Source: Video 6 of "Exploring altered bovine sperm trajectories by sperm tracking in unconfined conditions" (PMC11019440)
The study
The authors film frozen-thawed sperm from one bull in glass capillaries 200 µm deep, much deeper than standard chambers, and track the heads with their own MATLAB routine. They compare untreated sperm with sperm given the pesticide cypermethrin (0.1 nM), an inhibitor of protein phosphatase 2B, at 10, 30 and 60 min.

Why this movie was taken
It is the cypermethrin sample at 60 min. Brightfield, 20X objective, single panel, no fluorescent marker. It is a 1 s cut of a 10 s recording made at 100 frames per second, so the 100 frames are probably 10 ms apart. Coloured lines are computed head trajectories, already drawn in full in the first frame; colour gives the class by curvilinear velocity: blue slow (25-80 µm/s), green medium (80-150 µm/s), magenta rapid (above 150 µm/s). Cells classed as immotile are not tracked. No clock or scale bar is printed; the scale of this resized file is not stated.

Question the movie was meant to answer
How do sperm swim, in speed and path shape, after 60 min with cypermethrin?

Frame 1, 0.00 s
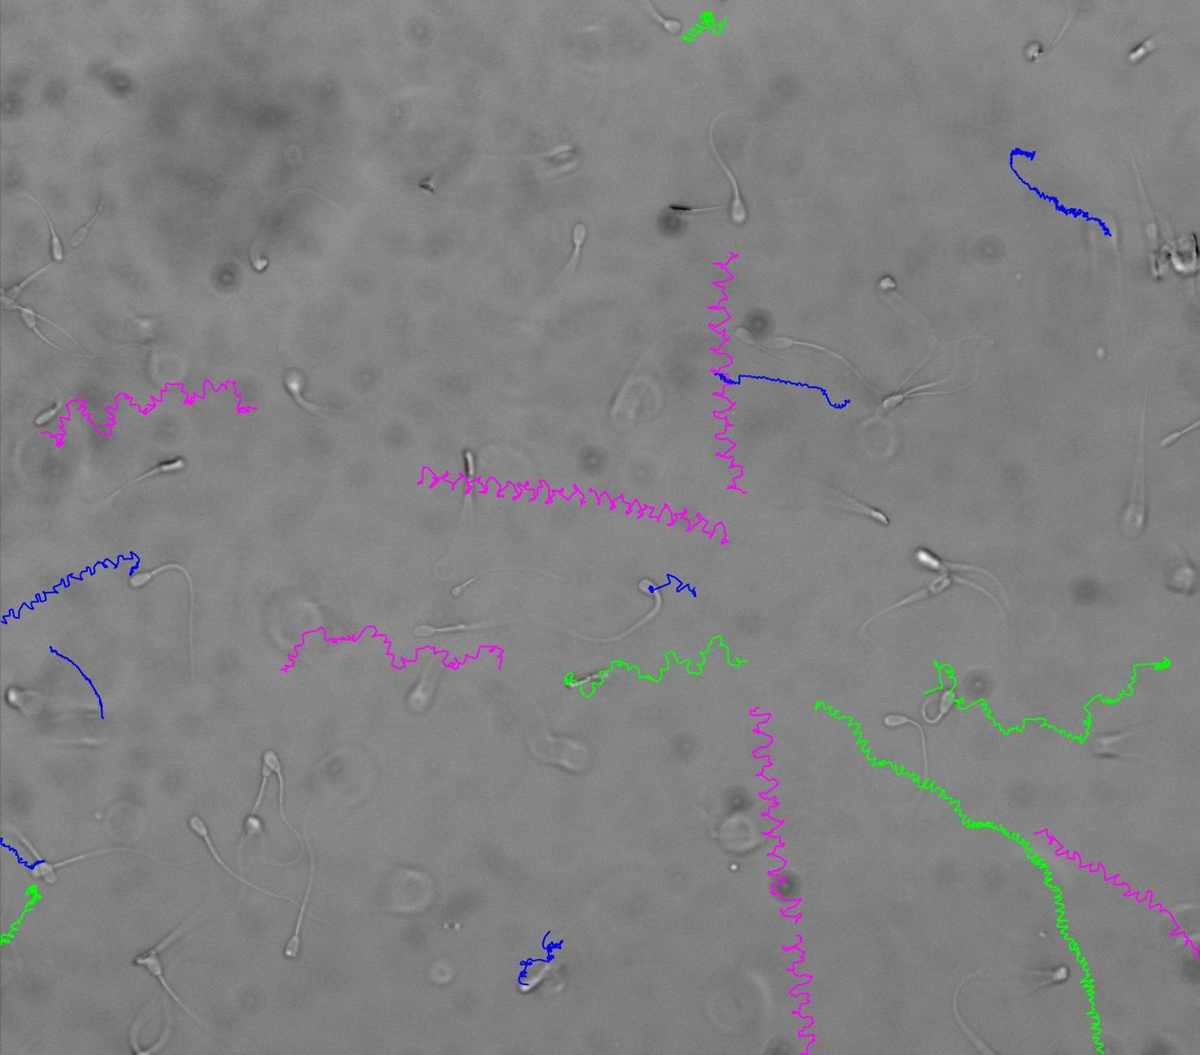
These are thawed bull sperm, each a flat, paddle-shaped head driven by one flagellum. Dynein motors slide the axoneme's microtubules to bend the tail, using ATP from midpiece mitochondria and glycolysis along the principal piece. Each beat pushes the cell forward and swings its head sideways, while calcium and protein phosphorylation tune the waveform. Protein phosphatase 2B (calcineurin) is a calcium-dependent phosphatase; in mouse sperm, losing its sperm-specific form stiffens the midpiece and impairs motility [PMC8536318]. The experiment asks whether inhibiting it with cypermethrin alters speed and path, in a chamber deep enough for sperm to roll and leave the focal plane.

After 60 minutes the population is mixed. The computed tracks, which already include later positions, assign six or so sperm to the rapid class, several following fairly straight zigzags, as expected when a beating tail drives regular head swings along a steady course. Others take meandering, hooked or compact paths, so forward progress differs widely. Many sperm have no track beside them; some may be immotile, but a track may also belong to another moment of the recording, so its absence here does not show that a cell cannot swim. Some sperm overlap or lie joined in small clusters. Heads appear broad or as narrow bright slivers, showing face and edge orientations. One frame cannot show beating, and without untreated sperm here, no feature can be credited to cypermethrin.

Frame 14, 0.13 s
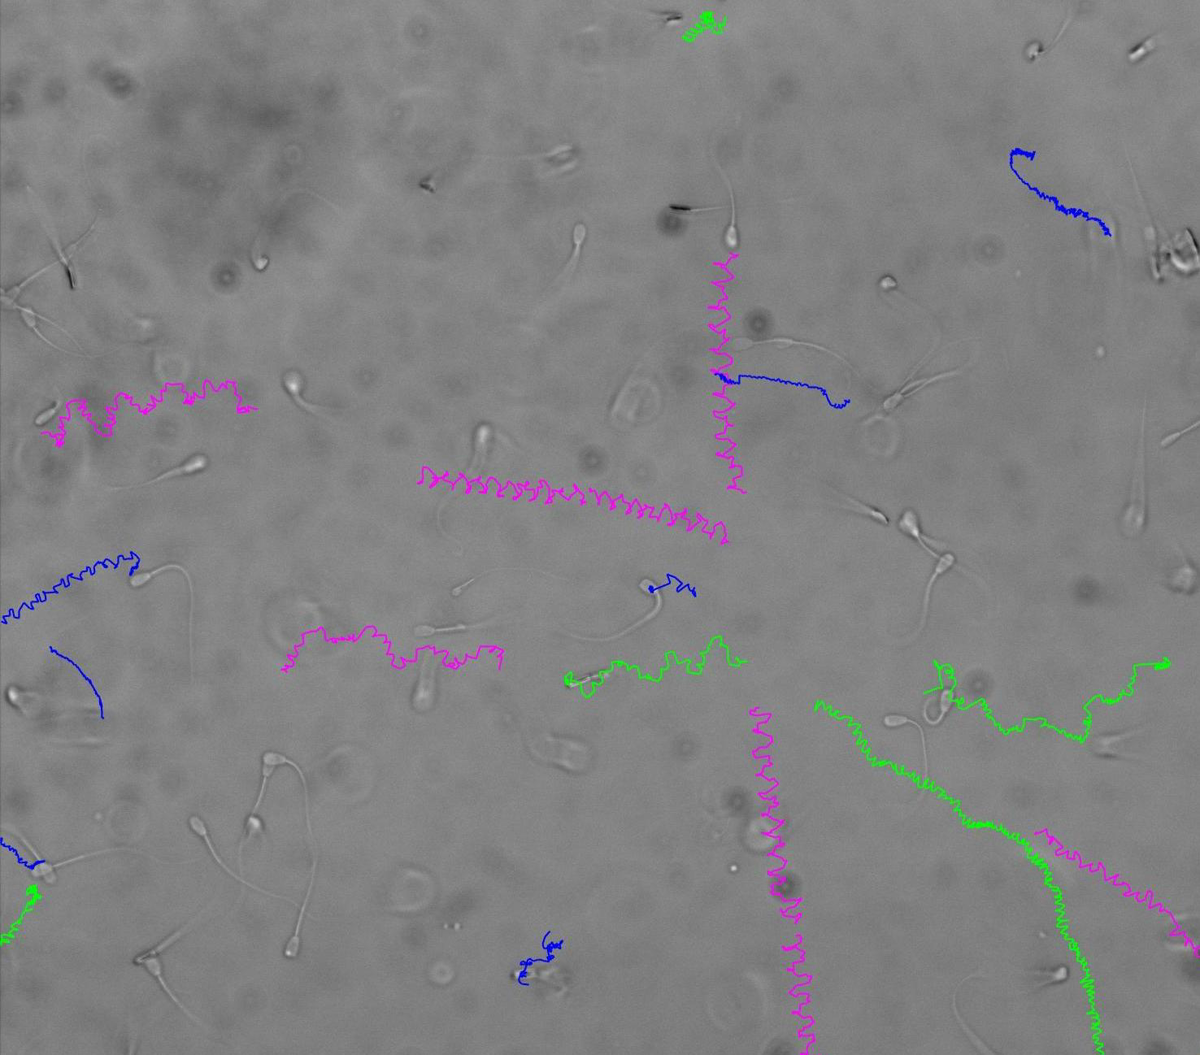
Several sperm are swimming under their own flagellar power. Their tails bend from side to side as their heads alternate between broad faces and thin edges, which means the flat heads are rolling. One cell at the upper left turns edge-on near 0.02, 0.07 and 0.13 s, about 18 edge-on views per second. A flat head is edge-on twice per full turn, so this would be about nine rolls per second. Rolling probably arises from a slightly three-dimensional beat, whose out-of-plane bends twist the cell.

The sperm above the vertical rapid track advances headfirst toward its start while its head swings and its tail reverses curvature. Another rolls forward at mid-left, and one near the centre advances as its head blurs, probably leaving the focal plane. None of these three lies on a track yet. Right of centre, two sperm that overlapped at the start swim apart: the upper one advances about one and a half head lengths and the lower one about half, their tails crossing on the way. Some cells with hooked tails do not move.

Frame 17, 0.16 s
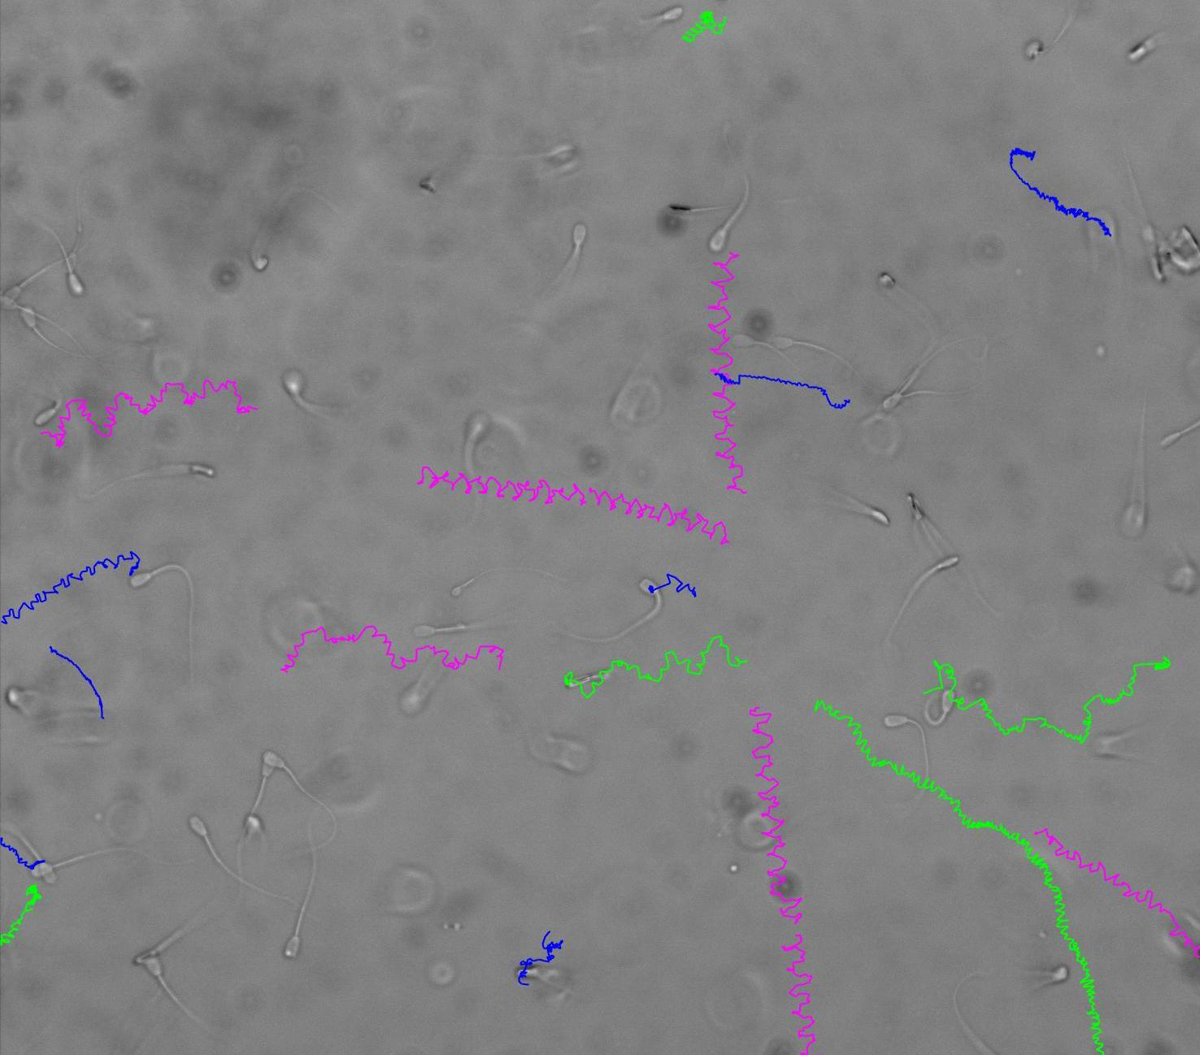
Rolling and head swinging happen together in the swimming sperm, as expected when one flagellar beat drives both. The sperm above the vertical rapid track shows its flat face at 0.13 s, is edge-on at 0.14 s and broad again by 0.15 s, while its head swings sideways and its tail curvature reverses. By 0.16 s the head leans fully to one side, as it did about 120 ms earlier, so one complete side-to-side swing takes about that long, near eight per second. Its edge-on phase lasts only about one frame, so the roll may be uneven, with a quick flip between longer face-on phases. Rocking back and forth, rather than full turning, remains possible.

The mid-left cell turns edge-on as it advances. Right of centre, both neighbouring heads turn edge-on, and the upper one moves on headfirst while its tail crosses over the other cell, so the two seem to overlap rather than to be joined. At lower left, one tail sweeps while its head stays put, perhaps stuck.

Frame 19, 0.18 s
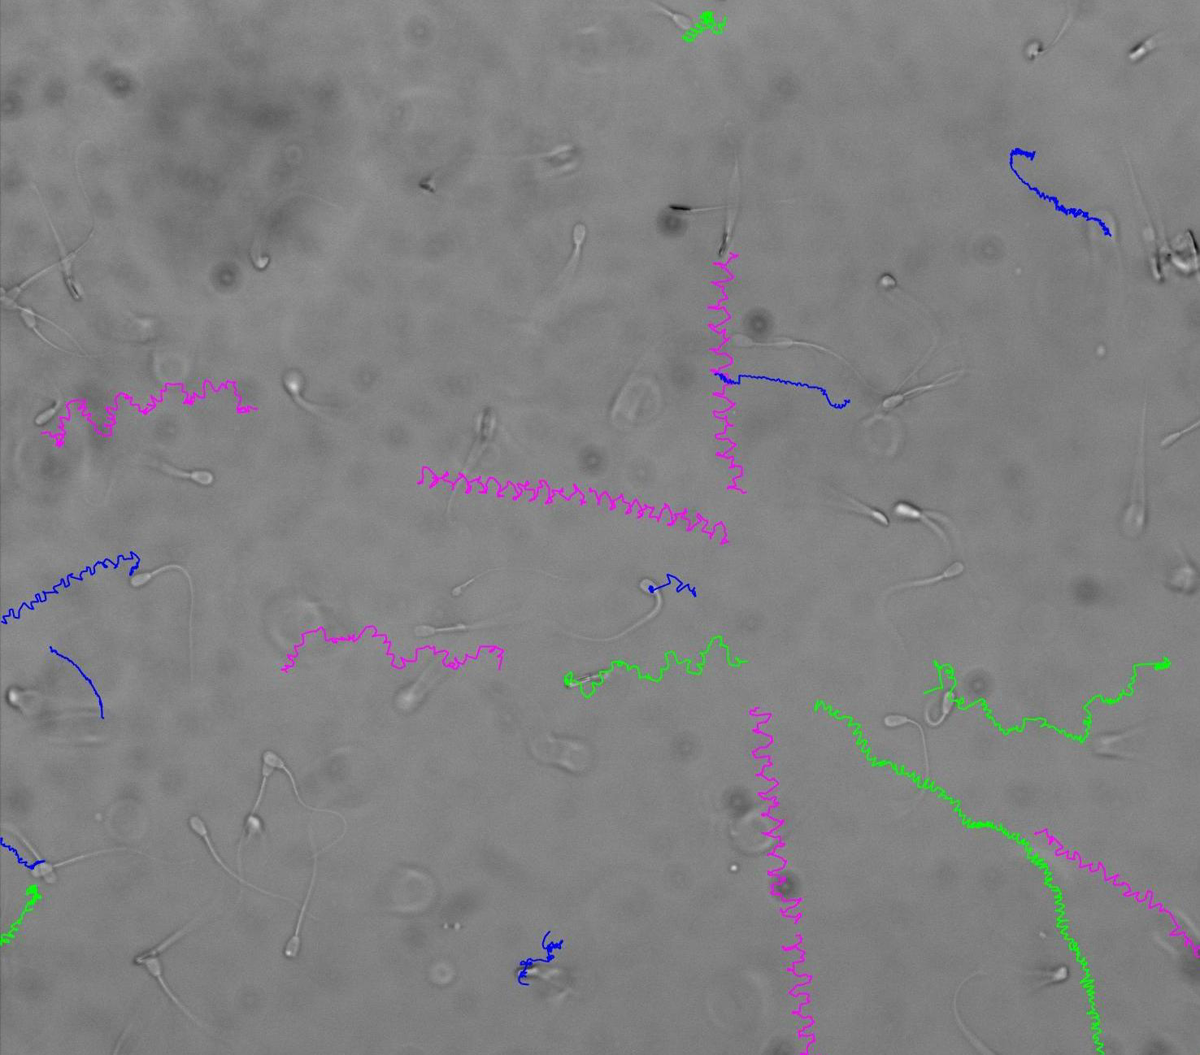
The heads keep rolling at a steady pace. The sperm above the vertical rapid track shows its broad face at 0.16 s, narrows at 0.17 s and is edge-on at 0.18 s, about 40 ms after its last edge-on view, as its tail straightens and it reaches the track's start. If each edge-on view marks half a turn, it rolls about 12 times per second, faster than its head swings from side to side (about eight per second), so roll and swing need not share one rate. Rocking would look the same in this silhouette.

The upper-left sperm is edge-on again about 60 ms after 0.13 s, holding to its slower nine or so rolls per second.

In the pair right of centre, the upper head flips from edge to face as its tail swings across. A clear gap now separates the two heads, so these are neighbours swimming independently. Nearby, a joined group stays put while a tail sweeps.

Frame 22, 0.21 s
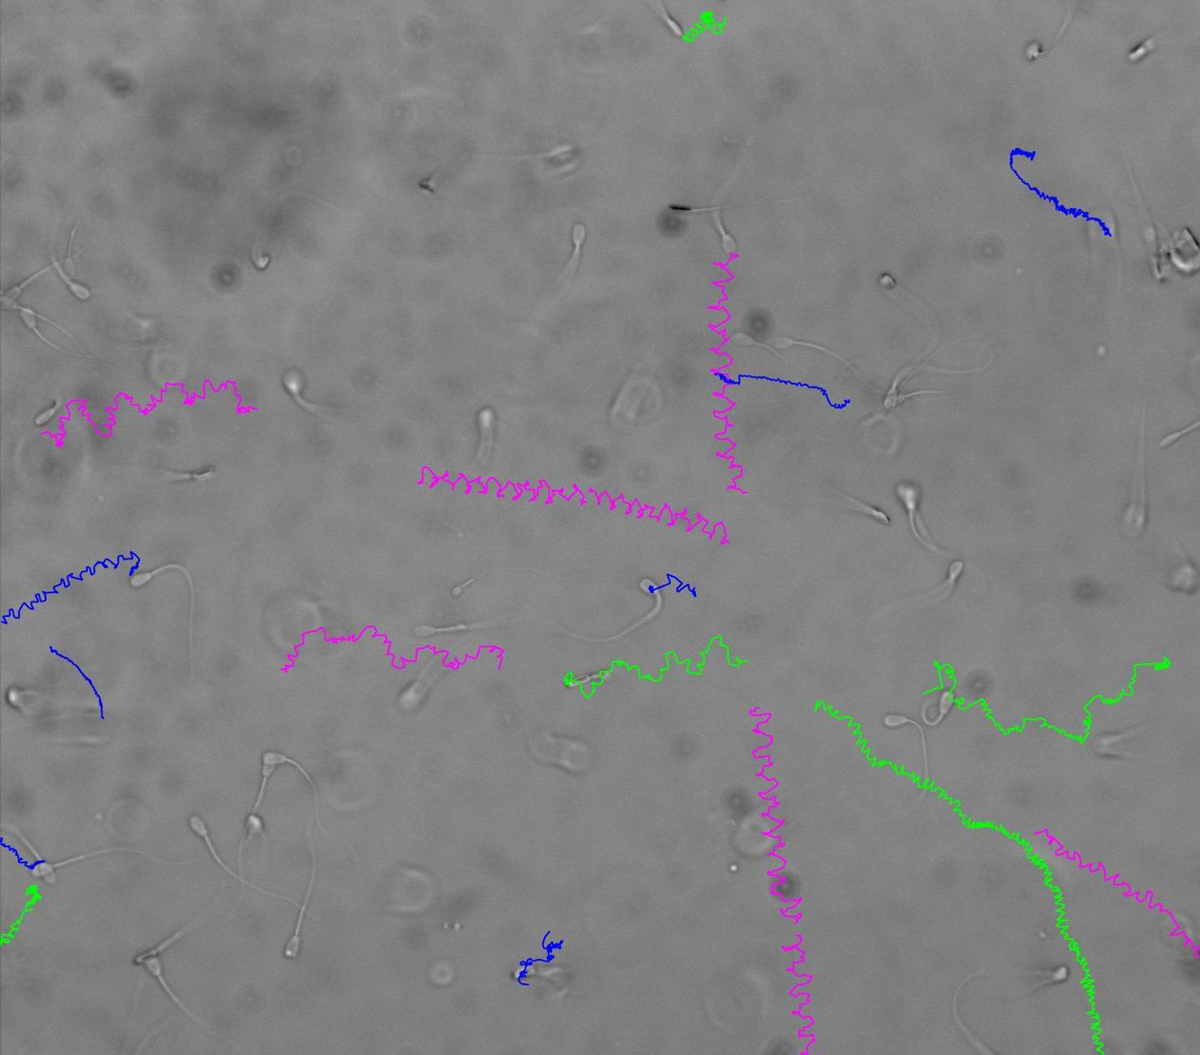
The swimming sperm go on rolling, each on its own timing, as expected if each flagellum sets its own rhythm. The sperm at the start of the vertical rapid track opens from edge-on at 0.18 s to a broad face by 0.20 s, about 40 ms after its last broad view, which fits the half-turn timing. It is narrow from 0.17 to 0.19 s, so the roll is more gradual than the quick flip I suggested. Its head shifts sideways with little forward gain as the tail bends near the neck. Such swings count toward curvilinear velocity, so "rapid" does not mean equally rapid progress.

The upper-left sperm also turns edge to face, while the mid-left one turns face to edge.

Right of centre, the upper head of the pair pivots sharply as its tail swings below it, with little travel. This could be one large beat swing or the start of a turn; its neighbour barely changes direction. In the joined group nearby, tails spread apart while the heads stay put, again suggesting wasted thrust.

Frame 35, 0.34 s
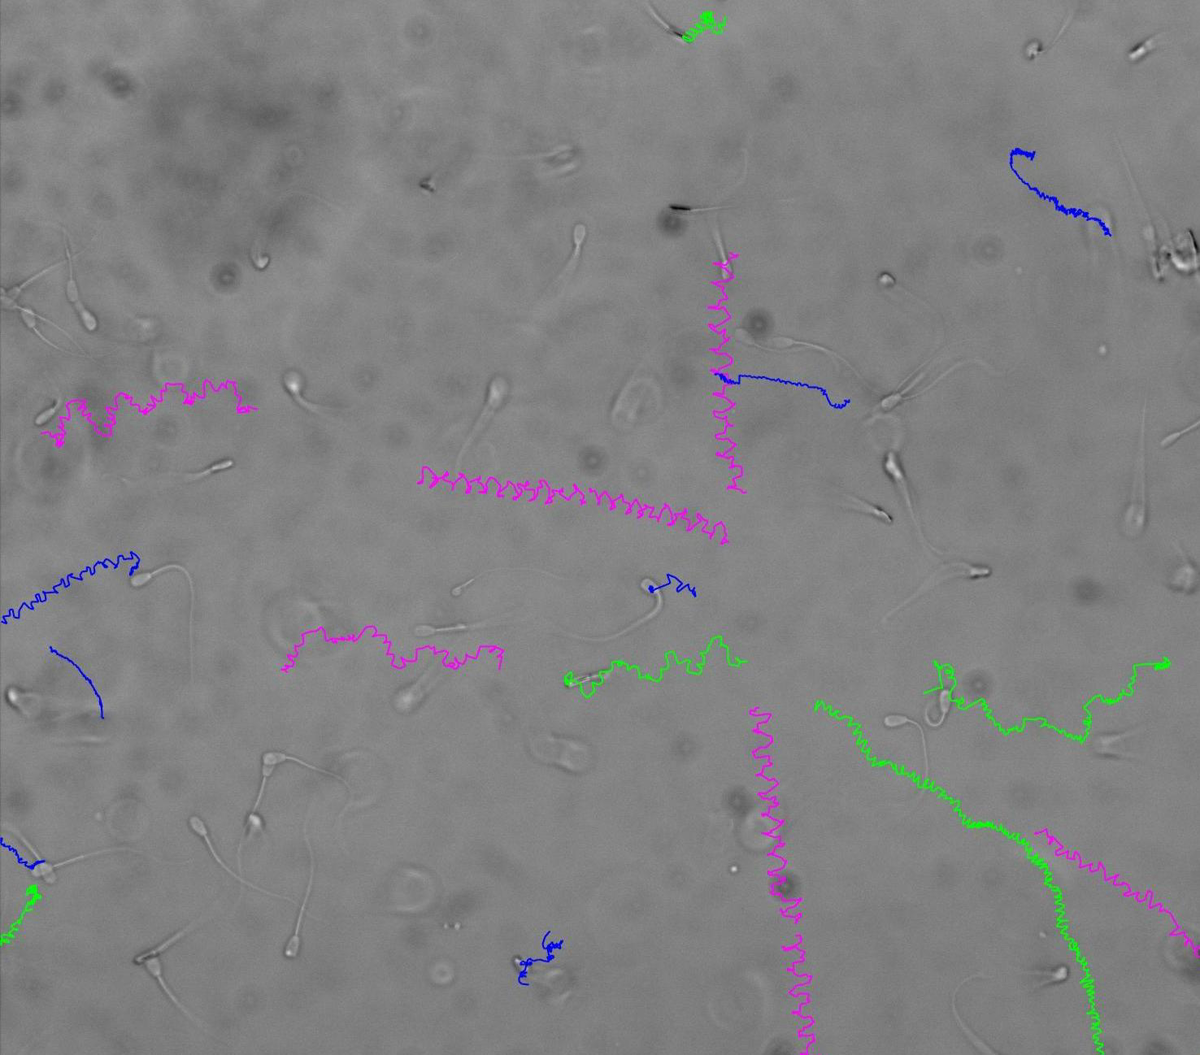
The sperm at the start of the vertical rapid track completes most of a swing cycle. Its head leans to one side at 0.25 s and to the other by 0.30 s, with tail curvature nearly mirrored, then heads back by 0.34 s. Its previous lean to that second side was near 0.16 s, so a full cycle takes about 0.13 s, again close to eight swings per second. Its head is broad at both extremes and narrow between, so roll and swing are clearly linked, though the head passes edge-on more than twice per cycle. Its head now lies on the track, whose zigzags plausibly record these swings.

The upper-left, mid-left and central sperm also advance headfirst; the central one shows its edge and then its broad face again.

Right of centre, the upper sperm of the pair moves forward, more than one head length in this interval, while its neighbour pivots through roughly 60 degrees over several frames. This outlasts a single swing in the other cells, so an asymmetric beat may be turning it, a waveform that calcium can promote in sperm; a slower, wider swing is the simpler reading. The joined groups sweep tails without travelling.

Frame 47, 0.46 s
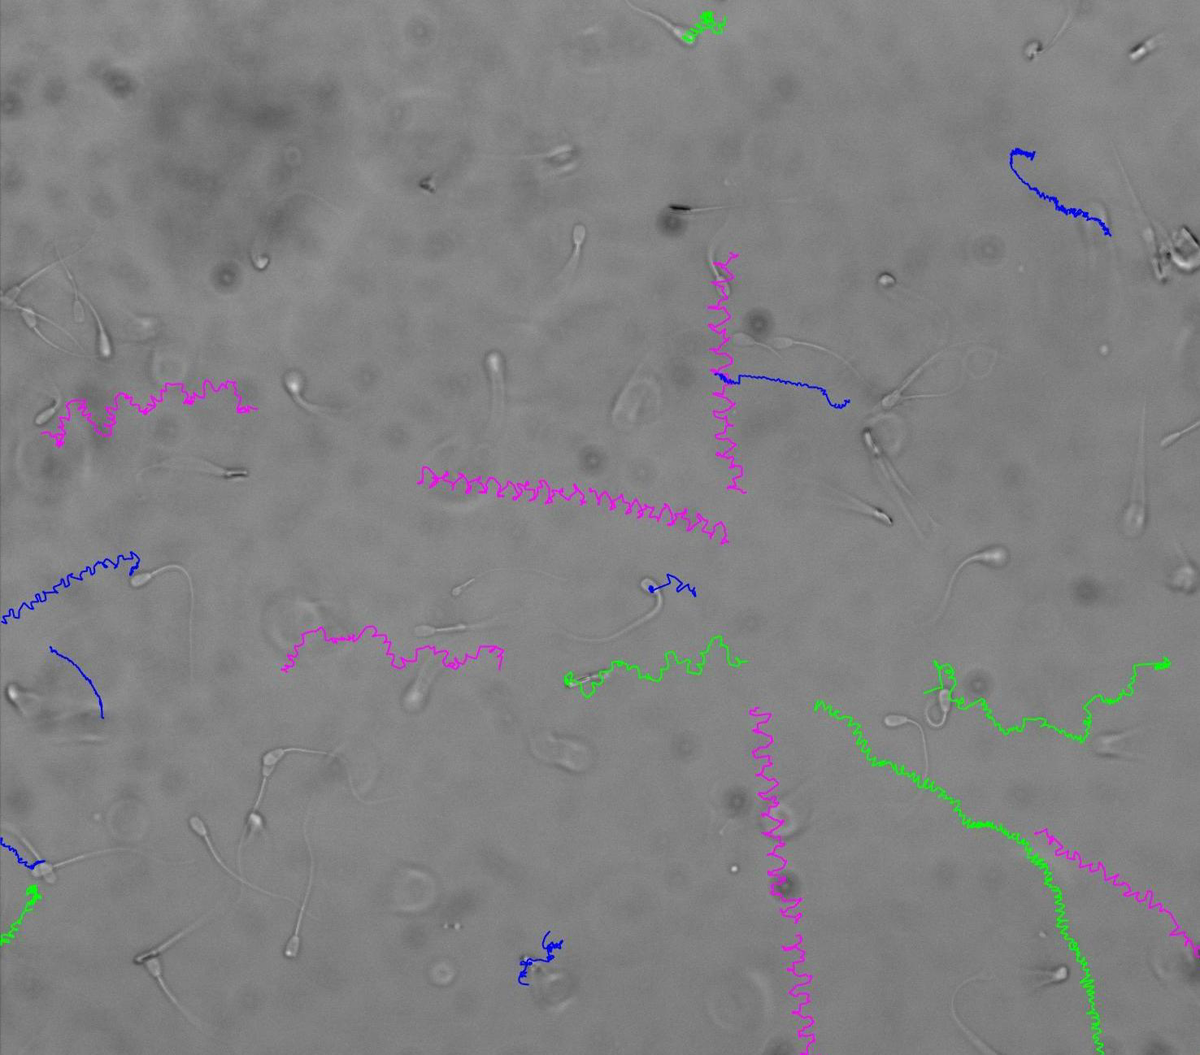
The central sperm now shows the coupling between swing and roll most clearly. Its head is broad at 0.34, 0.38, 0.42 and 0.46 s and narrow in between, while it swings to one side and back in about 75 ms. That makes roughly 13 swings per second with two edge-on views each, which suggests one roll per swing in this cell, though rocking is still possible. It advances about one head length in 0.12 s; taking 9 µm as a typical bull head, that is very roughly 75 µm/s of progress.

The sperm on the vertical rapid track mirrors its tail curve between 0.37 and 0.42 s and has largely restored it by 0.46 s, at about eight swings per second. It still turns edge-on every 40 ms or so, about three times per swing, so the one-to-one ratio is not general. On a rolling cell, the swing seen from above is the tail's beat mixed with the roll, so it need not equal the beat rate. This sperm gains less ground than the central cell, perhaps because more of its motion is sideways.

Right of centre, the neighbour in the pair pivots steeply by 0.40 s but faces its earlier direction again by 0.46 s, so my asymmetric-turn idea is weakened; large head swings fit better. Its partner keeps moving headfirst. Several hooked-tailed cells remain still.

